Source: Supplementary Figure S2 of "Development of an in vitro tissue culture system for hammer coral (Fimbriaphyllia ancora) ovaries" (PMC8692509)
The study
The authors isolate mesenterial tissue, containing ovary and attached mesenterial filaments, from polyps of female colonies of the stony coral Fimbriaphyllia ancora, collected a month or two before spawning. They test media and additives for keeping ovaries in culture for several days.

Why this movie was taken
It accompanies the description of tissue kept in the chosen medium: M199 diluted 10× with filtered seawater, pH 8.1, with 25 mM HEPES, ampicillin, penicillin and streptomycin, at 26 °C. It is a single colour view through a microscope, with no added stain or fluorescent marker mentioned. The paper describes ovaries as distinct swellings with pinkish colour; the mesenterial filaments are part of the same piece. The brown material is not identified. The full movie legend was not available, so the culture day, frame interval, playback speed and scale are unknown; no clock or scale bar is visible in the two frames checked.

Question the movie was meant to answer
How do the different parts of the isolated tissue look and behave over time in culture?

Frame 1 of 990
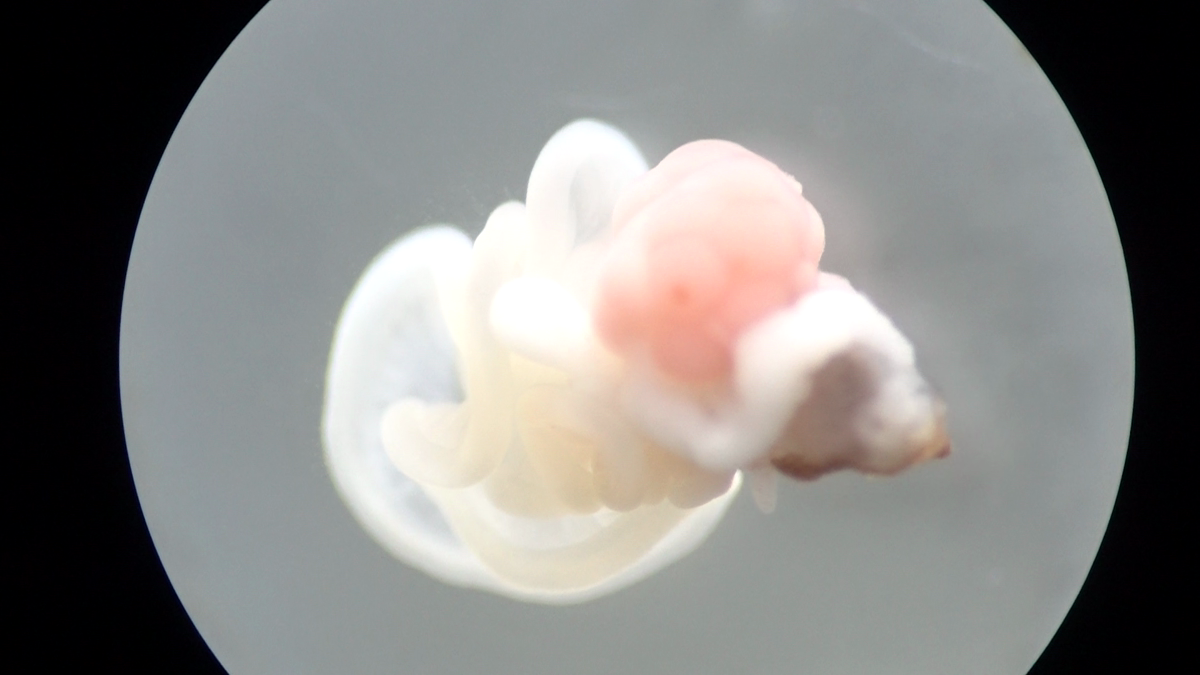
This explant is a piece of coral mesentery, one of the internal partitions of the polyp, carrying an ovary and its attached filaments. In corals generally, a mesentery is two gastrodermal sheets around a thin mesoglea. Oocytes grow within that mesoglea and are provisioned with yolk and lipid by the surrounding tissue. The filament along the free edge bears ciliated, glandular and stinging cells that drive fluid, secrete enzymes and mucus, and take up food. Cut from the polyp, the tissue loses its gastric circulation and nutrient supply, so the culture tests whether diluted medium can keep both parts intact and active.

Here the ovary is a compact, naturally pigmented swelling with a smooth, lobed surface, the lobes probably reflecting packed oocytes beneath the epithelium. The filaments are long, looped cords, still plump and smoothly outlined, and thrown into coils, as expected where a filament is much longer than the mesentery it borders. Neither part is visibly fragmenting, which argues against gross breakdown but does not prove the cells are alive. At the ovary's other side, paler opaque tissue carries dark material of unknown identity, possibly symbiont-bearing tissue, pigment or dying tissue. Ciliary beating or contraction cannot be judged from one frame.

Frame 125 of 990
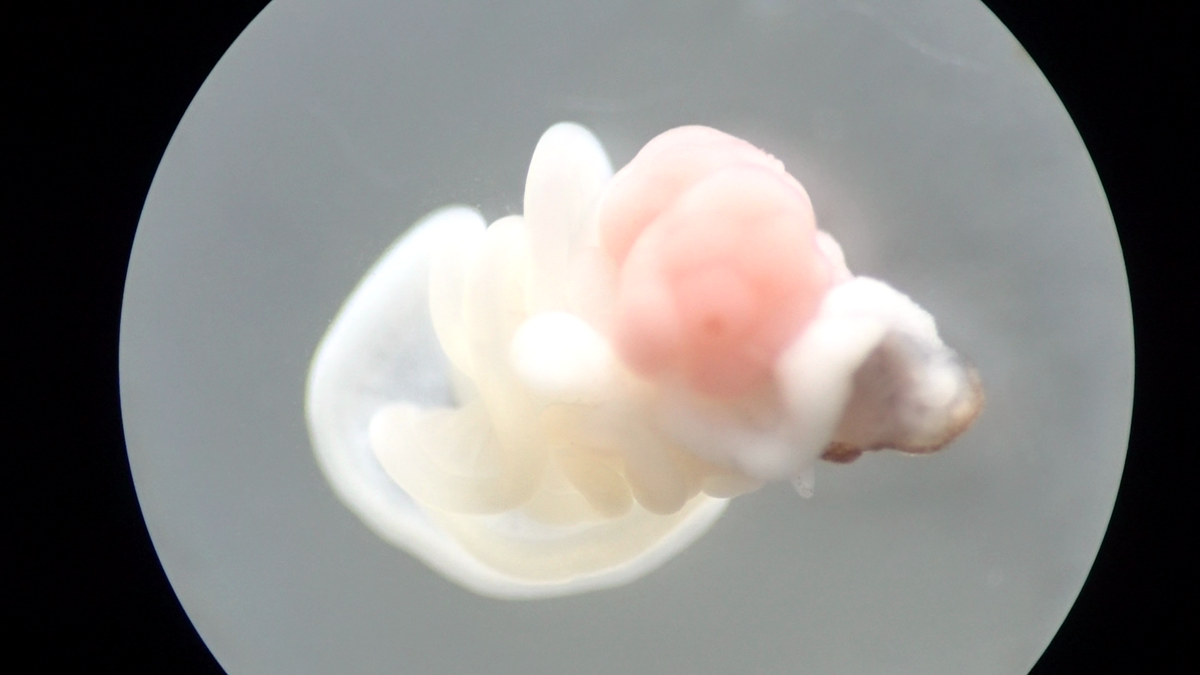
The explant is slowly rolling as one connected piece while marks on the dish stay still, so the tissue itself is turning. The small dark spot on the ovary travels across its near face and downward, the dark-bearing tissue swings up and outward, and the upper filament loop turns until its central gap closes from view. Beating cilia on the epithelium could supply such a sustained push; in an intact polyp they would move gastric fluid, but on a freed piece they can move the tissue. That is a guess, because no cilia are resolved and the few fine specks that can be followed around the filaments creep along no faster than the tissue, with no clear current streaming past it. A slow swirl in the medium would look the same. Smoothness alone does not exclude muscle, since contraction in this coral can be slow: isolated mouth pieces were shown contracted an hour after neuropeptide treatment (PMC7287070).

The two ends also move apart, by about 8% of the explant's length, through the turning view, slight uncoiling of the filaments, or both. The ovary's new face shows broad, overlapping folds, so its larger lobes need not be single oocytes. Both parts remain attached and intact.

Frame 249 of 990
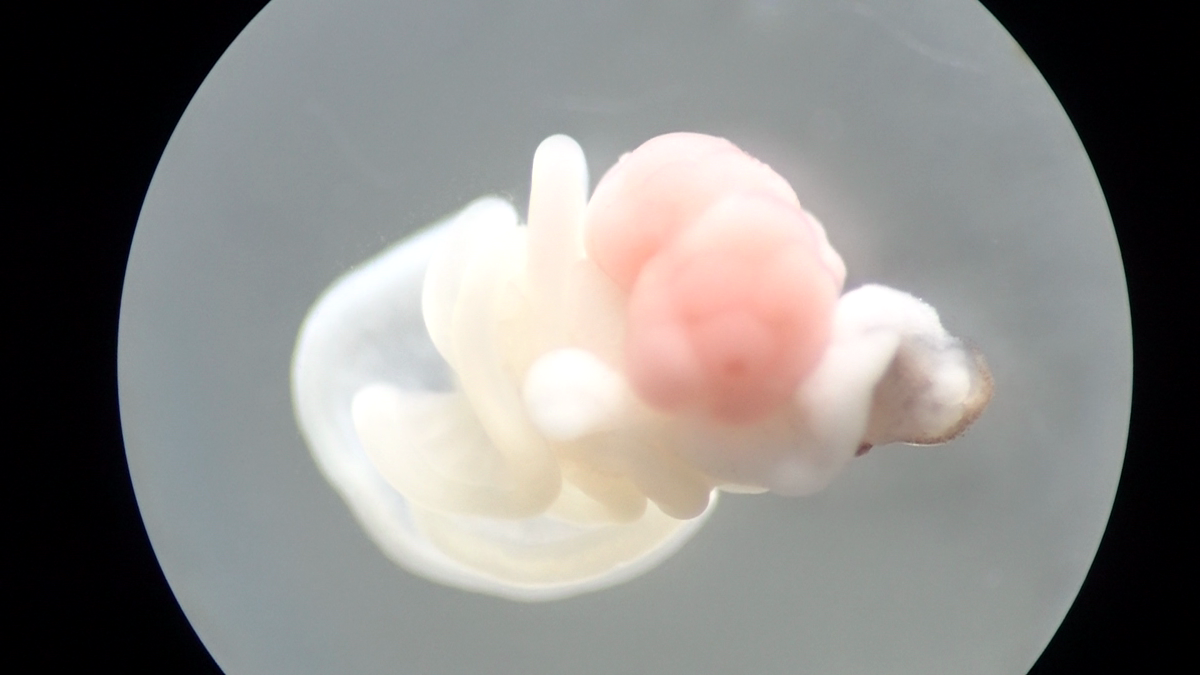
The explant keeps rolling in the same direction at a nearly steady pace, so the turning force is sustained, though its source is still hidden. The spot on the ovary and the rounded filament end beside it both travel downward, while the filament tip inside the large translucent loop shifts upward and outward. The piece turns almost in place, so simple drift fits poorly. Beating cilia or a local swirl could both do this: free specks beside the translucent loop and beyond the dark-bearing end creep the same way as the tissue next to them, so the nearby water or mucus is moving with the piece, and the movie does not show which drags which.

The upper filament loop now looks much narrower, probably because it is turning edge-on, and its height barely changes. The translucent loop reaches slightly farther from the ovary, and the filaments move a little differently from what a rigid turn of the ovary would give. They are therefore probably bending or relaxing outward as well, passively or by their own muscle. The ovary keeps its full, smooth lobes, with a deeper-looking cleft coming into view, and no oocytes or tissue are visibly shed.

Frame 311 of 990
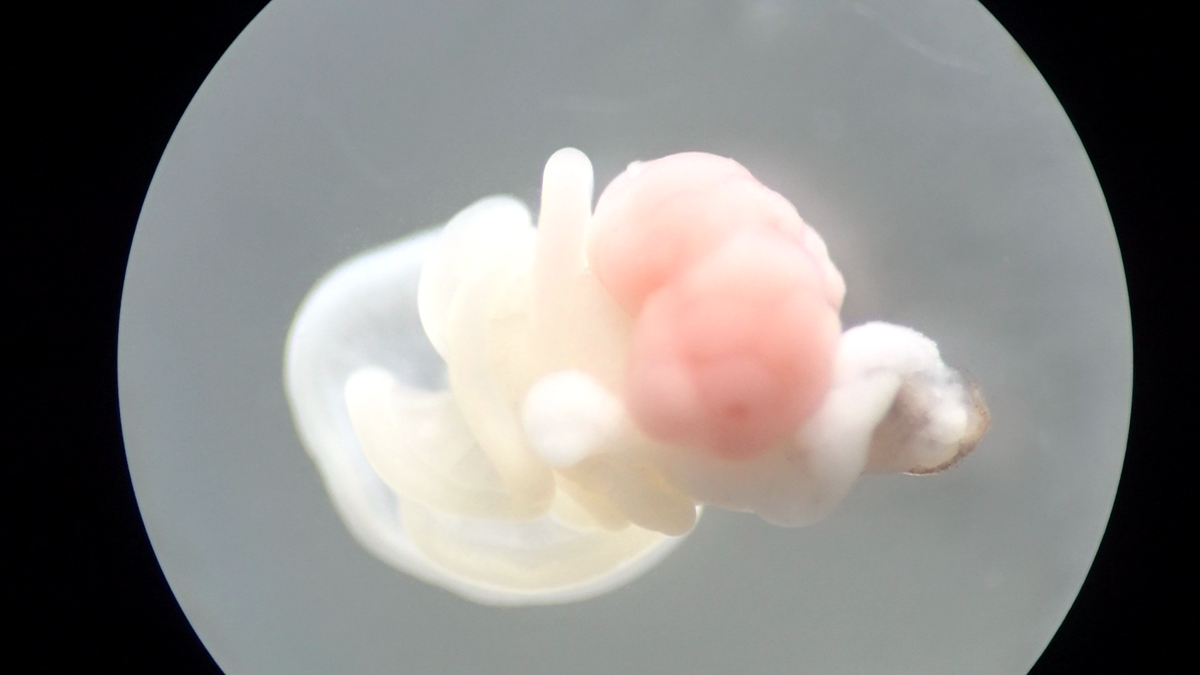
The ovary end now drops faster, so the force on the explant has changed rather than stayed even: the ovary's outline, almost level before, begins to sink, its spot travels downward at about twice its earlier rate, and the filament tip inside the translucent loop rises slightly. The dark-bearing tissue, which earlier swung upward, turns round and sinks with the ovary. A free speck in the medium beyond that end also stops rising and begins to sink at about the same time. The local fluid therefore shares this motion, which fits water dragged by the tissue or a swirl carrying both, and gives no sign of a separate ciliary current. Uneven ciliary thrust or gravity on the yolk-rich ovary could also start the dip.

The ovary itself moves without deforming much: its spot descends about twice as far as its upper outline, as expected for a rolling surface, while neighbouring bulges keep their arrangement. Small bumps along its outer edge become clearer, possibly individual oocytes pressing against the epithelium. The translucent loop hardly shifts while the ovary falls, so the softer filaments may bend at their attachment. They stay plump and attached.

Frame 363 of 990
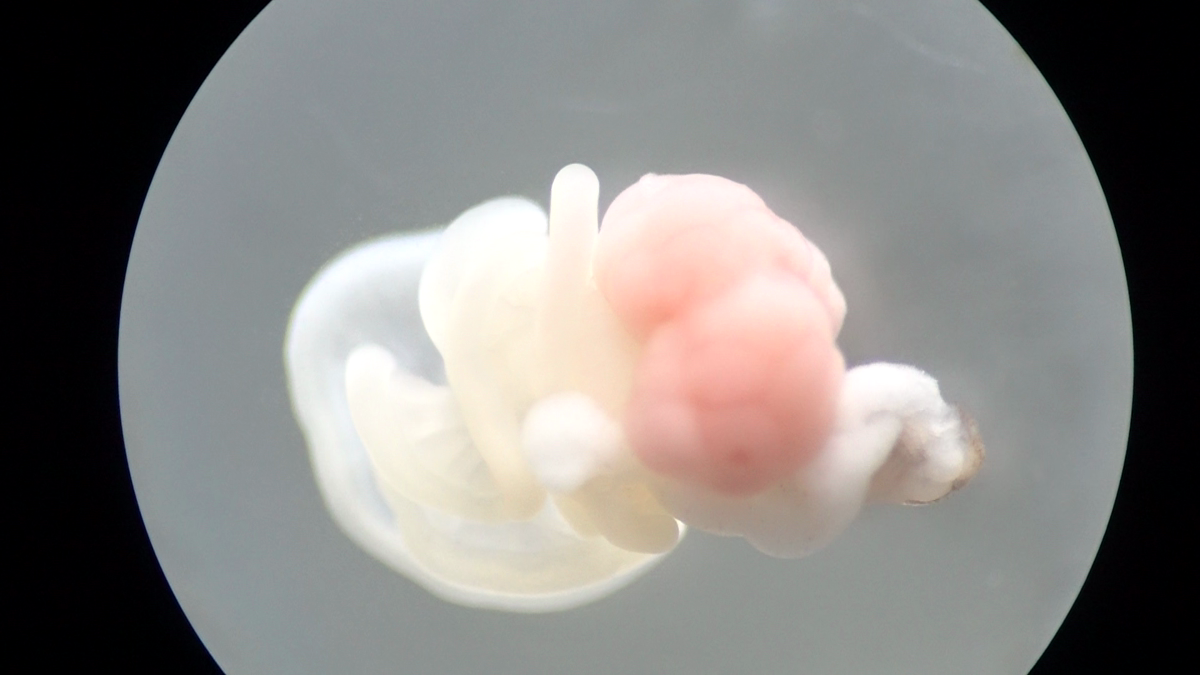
The ovary end goes on sinking quickly and without a pause, while the filaments do not follow it as part of one rigid body. The ovary's spot descends about twice as far as its upper outline, so its near face is still turning downward, and the dark-bearing tissue sinks with it. The filament tip inside the translucent loop rises, and that loop's outer limit barely shifts while its side wall gains a shallow bend. The ovary and dark-bearing end keep fitting a single rigid turn; the filaments depart from it clearly, so the long, thin cords and their mesenterial sheet are most likely bending relative to the heavier ovary. Water drag on soft tissue could bend them, and slow muscle action is also possible. A free speck beyond the dark-bearing end sinks too, so the nearby medium shares the movement.

Fine fan-like folds become clearer beside the rising tip, probably mesenterial sheet gathered along its longer filament. The ovary's lobes keep their arrangement, and no oocytes or fragments visibly come away, so the tissue connecting ovary and filaments still holds.

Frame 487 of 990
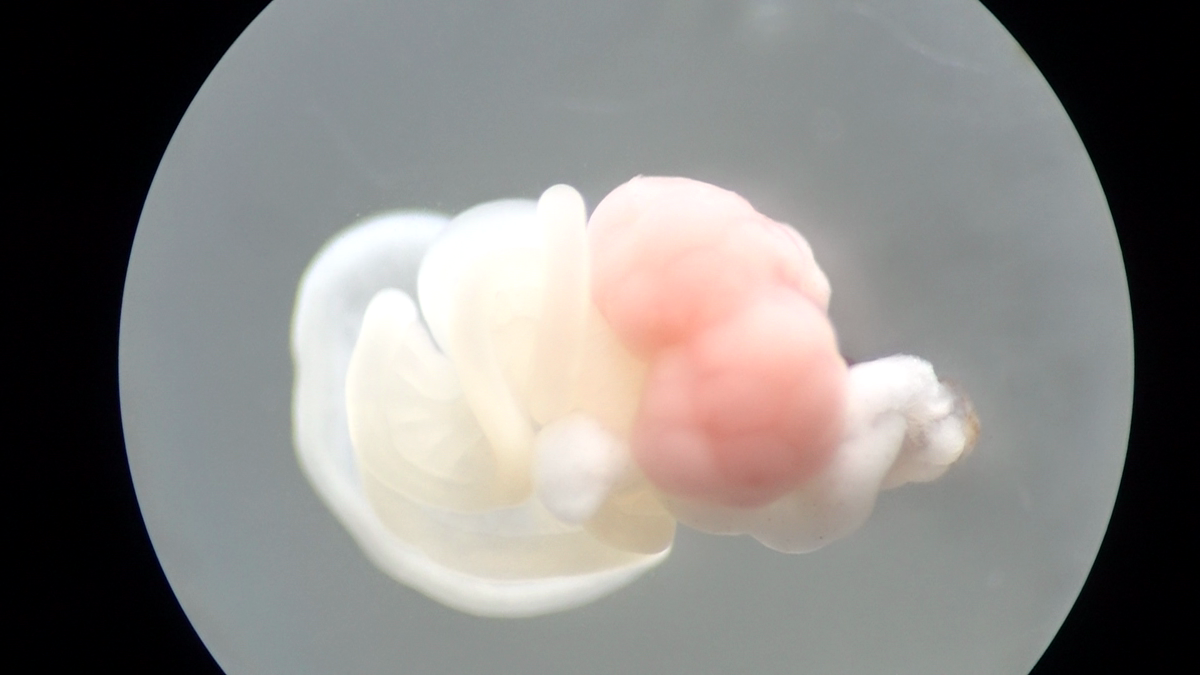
The balance of forces on the explant changes: the see-saw tilt reverses while the piece stays in motion. The ovary and dark-bearing tissue sink at first, level off partway through, then rise slightly, while the filament tip inside the translucent loop climbs throughout and the upright filament beside the ovary keeps dipping. This return weakens steady sinking of the yolk-rich ovary as the main cause of the earlier dip. Cilia on an irregular piece, pushing along new directions as it turns, could reverse the tilt, but a free speck beyond the dark-bearing end also sinks, levels and rises at nearly the same time, so a changing swirl in the medium explains it at least as simply.

The ovary's spot nears the lower edge and almost stops advancing, both because that surface is curving out of view and because the whole end stops sinking. The rising filament's folds open into a clear fan, supporting a mesenterial sheet gathered along its longer filament. Its large climb is more than the ovary's turn can account for, so this filament swings or bends relative to the ovary, passively or actively. The ovary's lobes hold their shape, and no tissue is visibly shed.

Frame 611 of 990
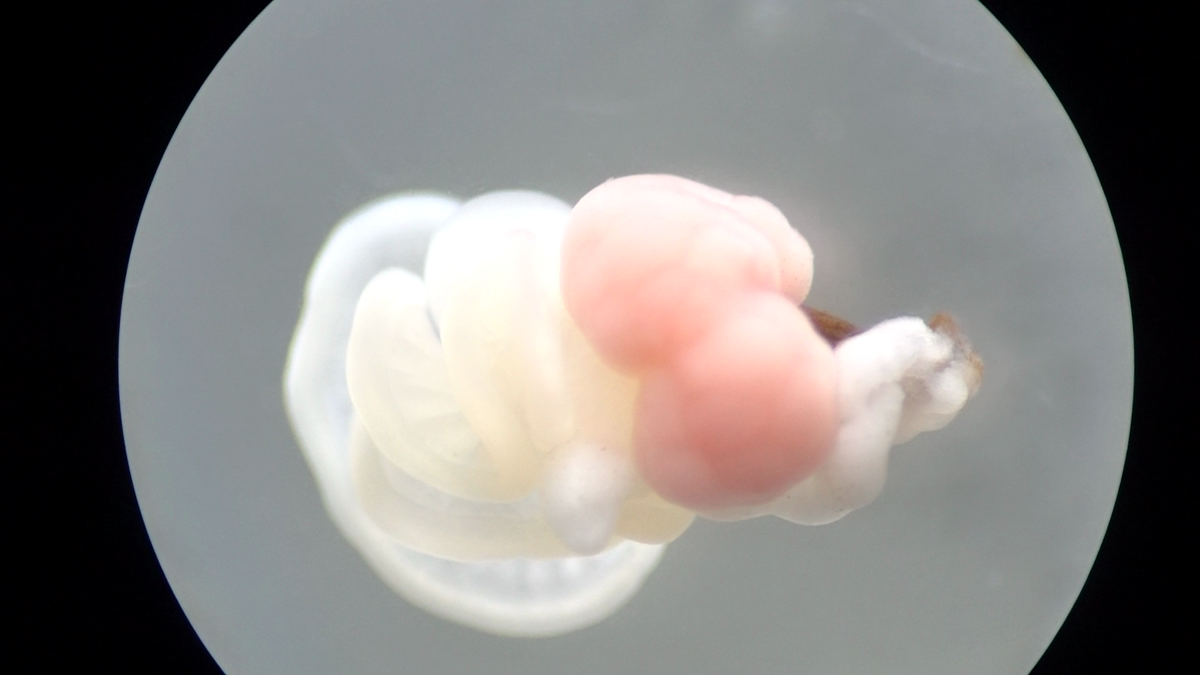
The explant keeps turning under a sustained force of unknown source, and the roll now carries tissue from its far side over the top. Behind the pale tissue next to the ovary, a narrow brown strip widens steadily, so the dark material extends along the hidden face as well as at the tip. Symbiont-bearing tissue is possible: in this species tentacle columns are brown with algae, whereas the filaments hold few and the body wall is white (PMC11269664). Host pigment or dying tissue could look similar. The reversed tilt continues: the dark-bearing end rises while the lower translucent filament loop dips.

That loop separates from the cream-coloured coil in front of it and shows a row of fine pleats along its inner side. This second set of folds strengthens the idea that mesenterial sheet is gathered along a longer filament. The upright filament no longer projects above its neighbours, probably because it has turned or bent toward the viewer rather than retracted.

A cleft comes into view between the ovary's upper lobes, which stay full, and no oocytes are visibly released.

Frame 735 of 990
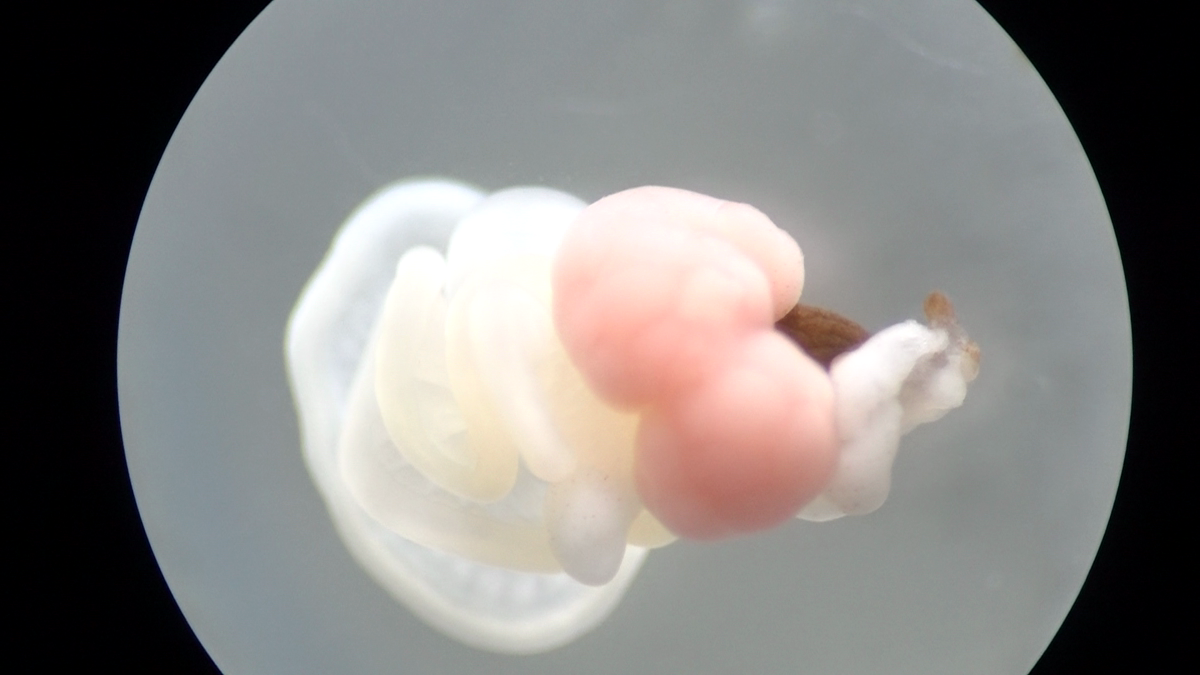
The explant keeps rolling the same way, and its hidden side reveals more organised tissue. The brown strip behind the ovary widens into a smooth-edged body with fine lengthwise streaks, and a small brown finger of tissue now stands up from the pale tip. Both fit intact pigmented or symbiont-bearing tissue better than shapeless dying debris. They may be a remnant of brown tentacle or nearby oral tissue cut out with the mesentery, although the identity cannot be settled without seeing cells.

The ovary's near lobes move down while a separate, finely bumpy lobe comes round from behind, showing that the organ is deeply subdivided rather than one rounded mass. Small bumps on this lobe may be oocytes under the epithelium.

The fan-bearing filament narrows and shifts toward the ovary while the coil below it extends outward. Turning edge-on must contribute, but the filaments move too differently from the ovary for one rigid roll, so bending relative to it is likely; whether muscle or water bends them is not shown. A rounded filament end emerges more clearly beside the pale knob. No part jerks, detaches or visibly releases oocytes.

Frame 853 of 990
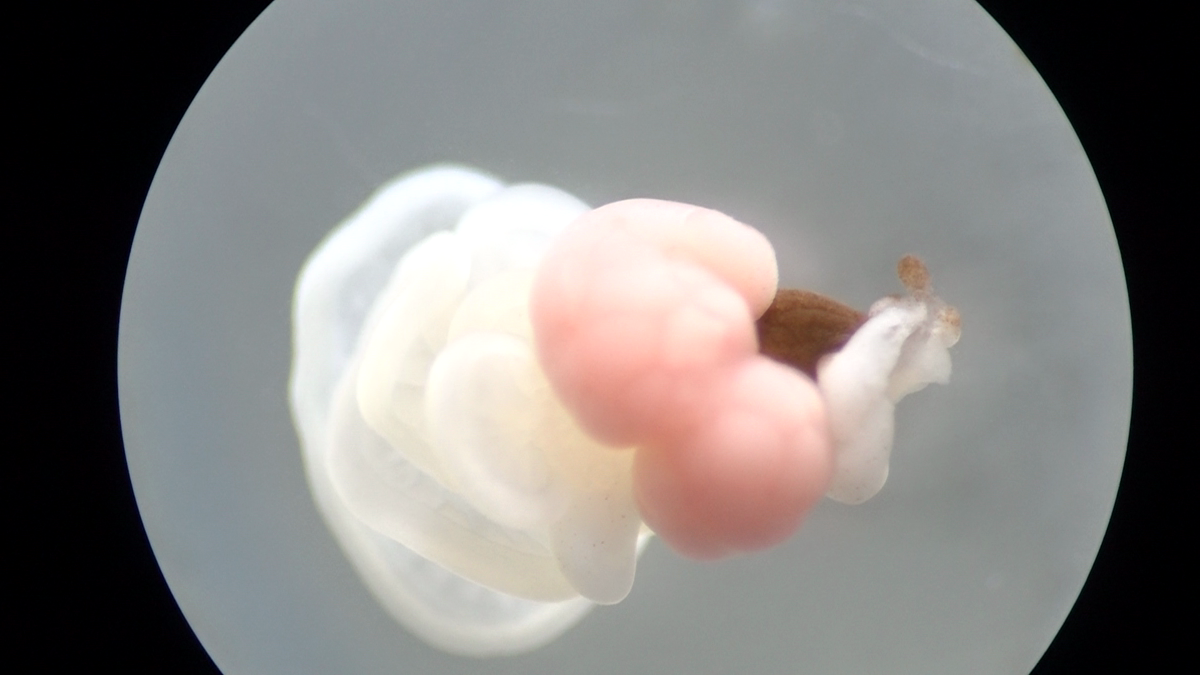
The explant keeps rolling without a visible pause, so whatever drives it, cilia or a swirl, has not faded or switched to bouts. The ovary sinks while the brown-tipped end climbs, and the hidden side continues to come over the top. The brown body behind the ovary widens smoothly and shows curved ridges and grooves, so it looks like a folded sheet of tissue. That strengthens the case against loose debris, and symbiont-bearing tissue is a reasonable guess, but cells or algae would have to be resolved to confirm it.

Among the filaments, a narrow fold beside the ovary opens gradually into a broad, rounded loop. It is partly turning from edge-on to face-on, but the filaments again depart clearly from the ovary's rigid turn, so the fold is probably also swinging or unfolding on its mesentery. The frames do not tell passive bending from slow muscle action. The explant also looks slightly shorter end to end, which tilting toward the viewer explains without contraction. The ovary's lobes stay full, and no oocytes are visibly released.

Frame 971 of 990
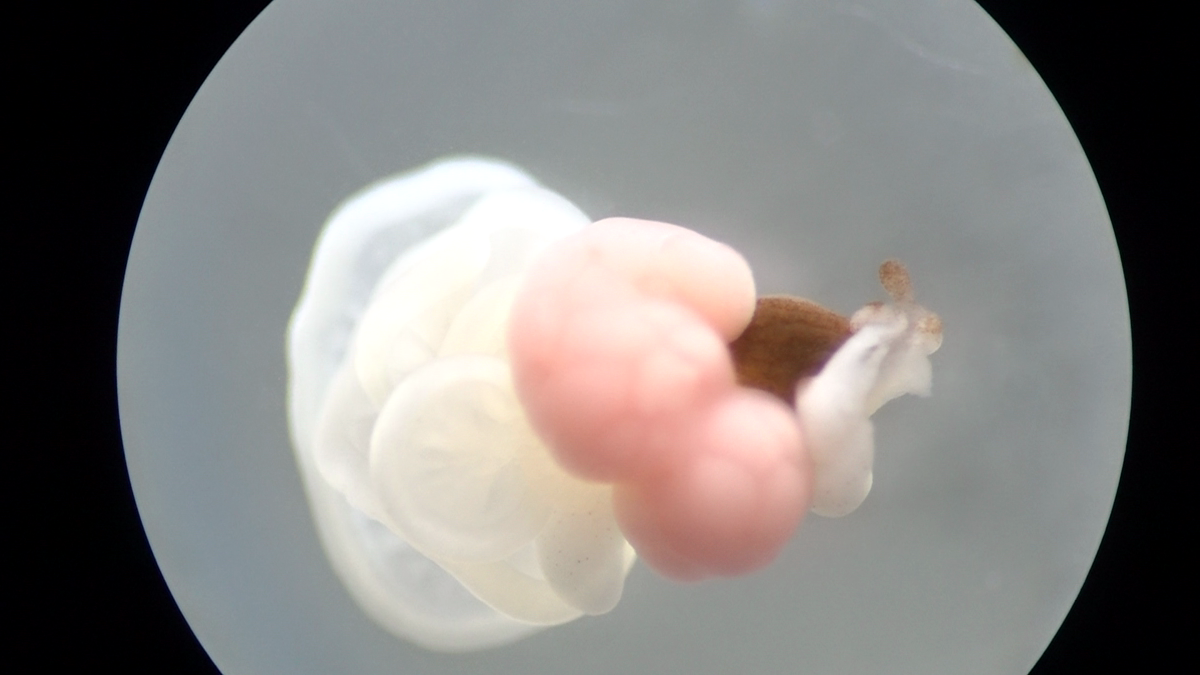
The explant still turns, but its tilt has eased: the brown-tipped end stops climbing and dips slightly while the ovary keeps sinking. An irregular ciliated piece could change tilt this way as its push points in new directions, and a swirl in the medium could do so equally well; the frames favour neither.

The loop beside the ovary opens into an almost complete disc, with pleats radiating inward from a smooth rim. This is the clearest view yet of the probable arrangement: mesenterial sheet gathered into a ruffle, edged by a longer filament, in keeping with the undulating isolated filaments described for this species (PMC11269664). In a living coral, such ruffling would pack more digestive and absorptive surface into the gastric cavity. Turning face-on explains part of the opening, but the filaments move differently from the ovary, so some unfolding or bending is likely.

The ovary's lower lobe shows branching grooves between rounded bulges, possibly groups of oocytes, and more of the streaked brown body appears behind it. The ovary end draws slightly toward the filaments while the outer loop stays put, so foreshortening is likely, with slight contraction not excluded. No tissue or oocytes are visibly shed.

